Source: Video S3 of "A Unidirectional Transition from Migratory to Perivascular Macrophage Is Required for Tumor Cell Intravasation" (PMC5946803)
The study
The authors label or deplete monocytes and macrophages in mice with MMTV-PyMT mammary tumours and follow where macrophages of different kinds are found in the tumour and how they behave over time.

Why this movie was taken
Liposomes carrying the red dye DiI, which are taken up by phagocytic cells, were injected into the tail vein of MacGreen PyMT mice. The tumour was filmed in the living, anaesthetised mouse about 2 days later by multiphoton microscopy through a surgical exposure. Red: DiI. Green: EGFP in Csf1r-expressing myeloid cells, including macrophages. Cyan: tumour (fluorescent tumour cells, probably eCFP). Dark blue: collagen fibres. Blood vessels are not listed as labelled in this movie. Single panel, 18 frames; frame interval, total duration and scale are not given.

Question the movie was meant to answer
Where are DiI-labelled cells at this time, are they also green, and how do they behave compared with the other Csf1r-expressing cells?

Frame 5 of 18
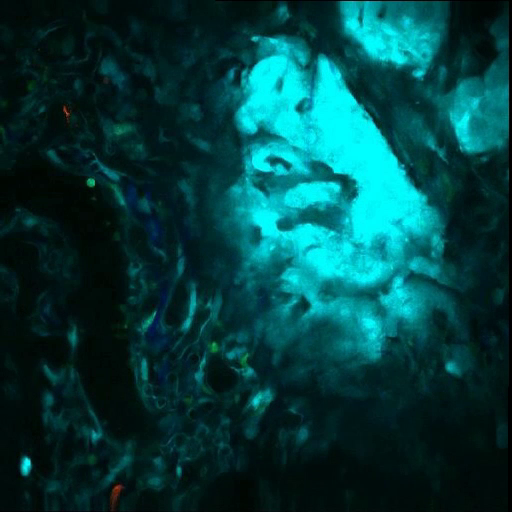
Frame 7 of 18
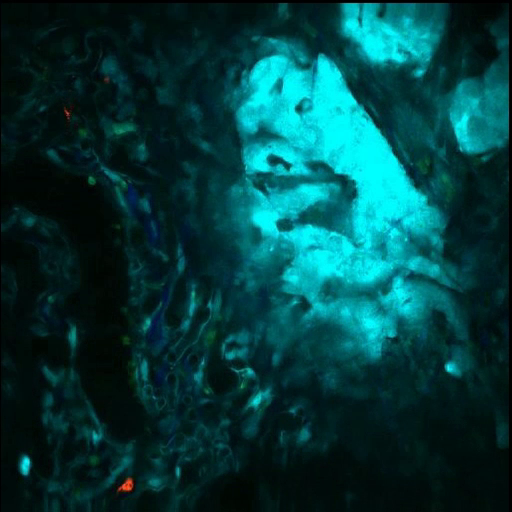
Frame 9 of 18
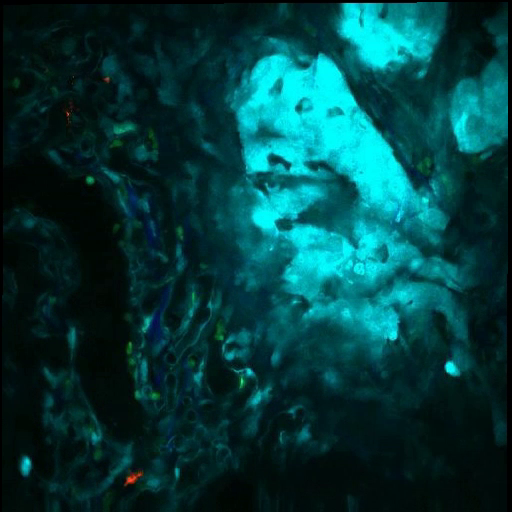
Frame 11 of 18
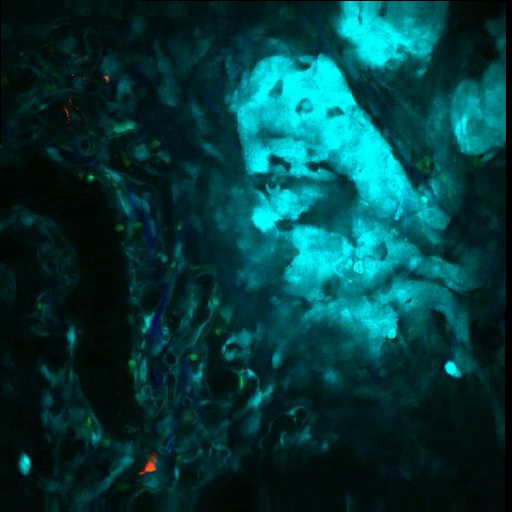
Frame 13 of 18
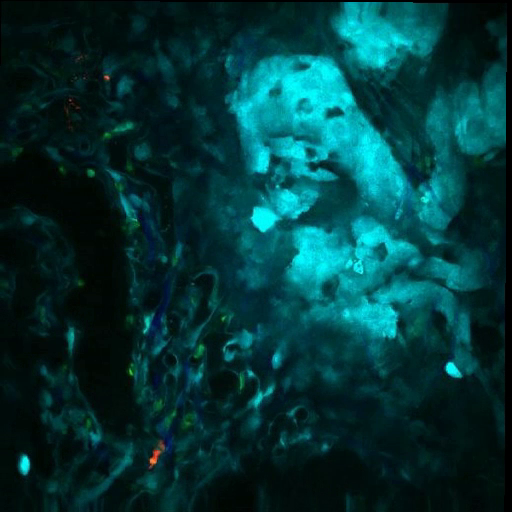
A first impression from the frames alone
A DiI-loaded cell moves persistently one way and elongates once it reaches collagen. The frames show a DiI-bright body entering by the field edge, compacting, forming a wedge with a rear tail, then becoming a slender spindle beside a collagen strand (about frame 13 onward). It never reverses, and a nearby tumour-fluorescent cell keeps its place. Migrating macrophages are known to follow collagen. The inference is that a cell loaded with liposomes about two days earlier is motile and joins a matrix track, so uptake does not mark only sessile perivascular phagocytes. It is one cell, and a slanted cell or path viewed at changing depth could add apparent motion.

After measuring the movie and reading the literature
Dye-loaded immune cell crawls, then stretches beside collagen
One immune cell carrying liposome dye crawls steadily through the tissue of a mouse breast tumour and becomes long and thin beside a collagen strand; the paper already pictures this very cell, other dye-carrying cells near collagen did not do the same, and the movie cannot show that collagen caused the stretching.

What is missing comes first. To say that collagen made this cell stretch one needs z-stacks, many cells and a perturbation of the fibres. None is available. The one repeat available is negative: in the other dye movie, 0 of 2 dye-labelled cells followed beside collagen become lasting spindles, and the larger one goes from elongated to mostly compact.

Two days after dye-filled liposomes are injected, a few cells in the tumour are red. In this movie 1 of 3 red bodies followed in the tissue travels. Between frames 7 and 17 it covers 69 px net along a 72.5 px path, without stepping back, while landmarks shift by 5 px or less. A compact body with a rear tail sends out a process in front and thins. Its aspect ratio is near 2 until frame 12 and 6-7 by frames 15-17, at every threshold tried, with area and red signal nearly constant.

Visible contact with blue begins at frame 13. Part of the strand was already in view during frames 10-12, so it did not simply appear with the cell. Four measurements weaken the link all the same. Cell and strand differ by 30 deg at first contact and agree only later. Many other strands run in much the same direction (11 of 45 object readings within 10 deg, with repeats). The cell's axis turned before visible contact. And depth drifts: tissue right of the cell correlates only 0.25 between frames 5 and 17, and blue also rises where there is no dye-labelled cell. The long tail in frames 4-6 is partly stretching at the image edge.

So movement and thinning of this one cell are seen. Active crawling is inferred at about 90%, since a fixed slanted structure fits poorly with the steady fold and wall beside it. Collagen as the cause is untested; I put it at about 25%. Cell identity rests on the authors, because green and red cannot be separated here.

The source paper already uses this cell. Figure 1D shows it at three times, the last as a spindle beside collagen, and the text says the few dye-positive cells were often motile and found in stroma. That new arrivals are motile and not sessile is its main claim. The nearest outside paper shows fast, elongated tumour cells on collagen, with macrophages joining them on fibres. What is left as new is the timing of one shape change, and interest is low.

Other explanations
1. Fixed slanted structure cut at changing depth (about 7%). For: depth changes. Against: the cell travels 69 px while the fold and wall beside it stay within a few px at 0.67-0.82 correlation; tail and front change separately.

2. Real movement, but the match with collagen is coincidence of depth or of a common fibre direction (about 35%). For: blue also rises where there is no DiI cell; many blue objects share this direction; mismatch at first contact. Against: part of the strand is in view for frames 10-12, before contact; axes agree within about 6 deg in frames 15-17.

3. Elongation by squeezing through a gap, or by rotating into the plane, not fibre guidance (about 25%, overlaps rival 2). For: crowded stroma. Against rotation: projected area stays near 190 px.

4. Cell inside a small unlabelled vessel or lymphatic (about 8%). For: vessels unlabelled. Against: it takes 13 frames to cross, while the red spot in the dark channel is there in one frame only. Slow crawling along a vessel wall is not excluded.

5. Edge distortion makes the tail in frames 4-6 (about 80%, for that detail only).

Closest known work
PMC5946803 (source, opened): same cell, same movement, same spindle in Figure 1D, same reading of motile new arrivals in collagen-rich stroma. Left as new: only the timing of thinning against visible contact, in one cell.

PMC8234170 (opened): nearest outside paper. Carcinoma cells move fast and elongated on collagen fibres in mammary tumours and on thin fibres in culture, where macrophages join them in alternating streams. Differs: shape and speed data in the passages read are for tumour cells, not DiI-loaded monocytes.

PMC6167950 (opened at the passages found): M2 macrophages adapt migration mode to the matrix. Differs: culture, no event filmed in an animal.

PMC5394287 (not opened; abstract opening seen): contact guidance by aligned fibres, carcinoma focus.

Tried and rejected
In-plane drift as the cause of the track: rejected. Fading, saturation or mask threshold as the cause of thinning: rejected. Collagen appearing only after the cell arrives: rejected in part, blue is there in frames 10-12. Tail in frames 4-6 as biology: set aside. Frame 18 as a time point: near copy. Alignment as proof of guidance: rejected, the direction is common and first contact is 30 deg off. GFP in the cell: undecidable. Blue under the red cell: compression noise. Absolute speed: no trustworthy scale. Searches for macrophages on collagen in live mammary tumours gave mostly static-collagen or tumour-cell papers.

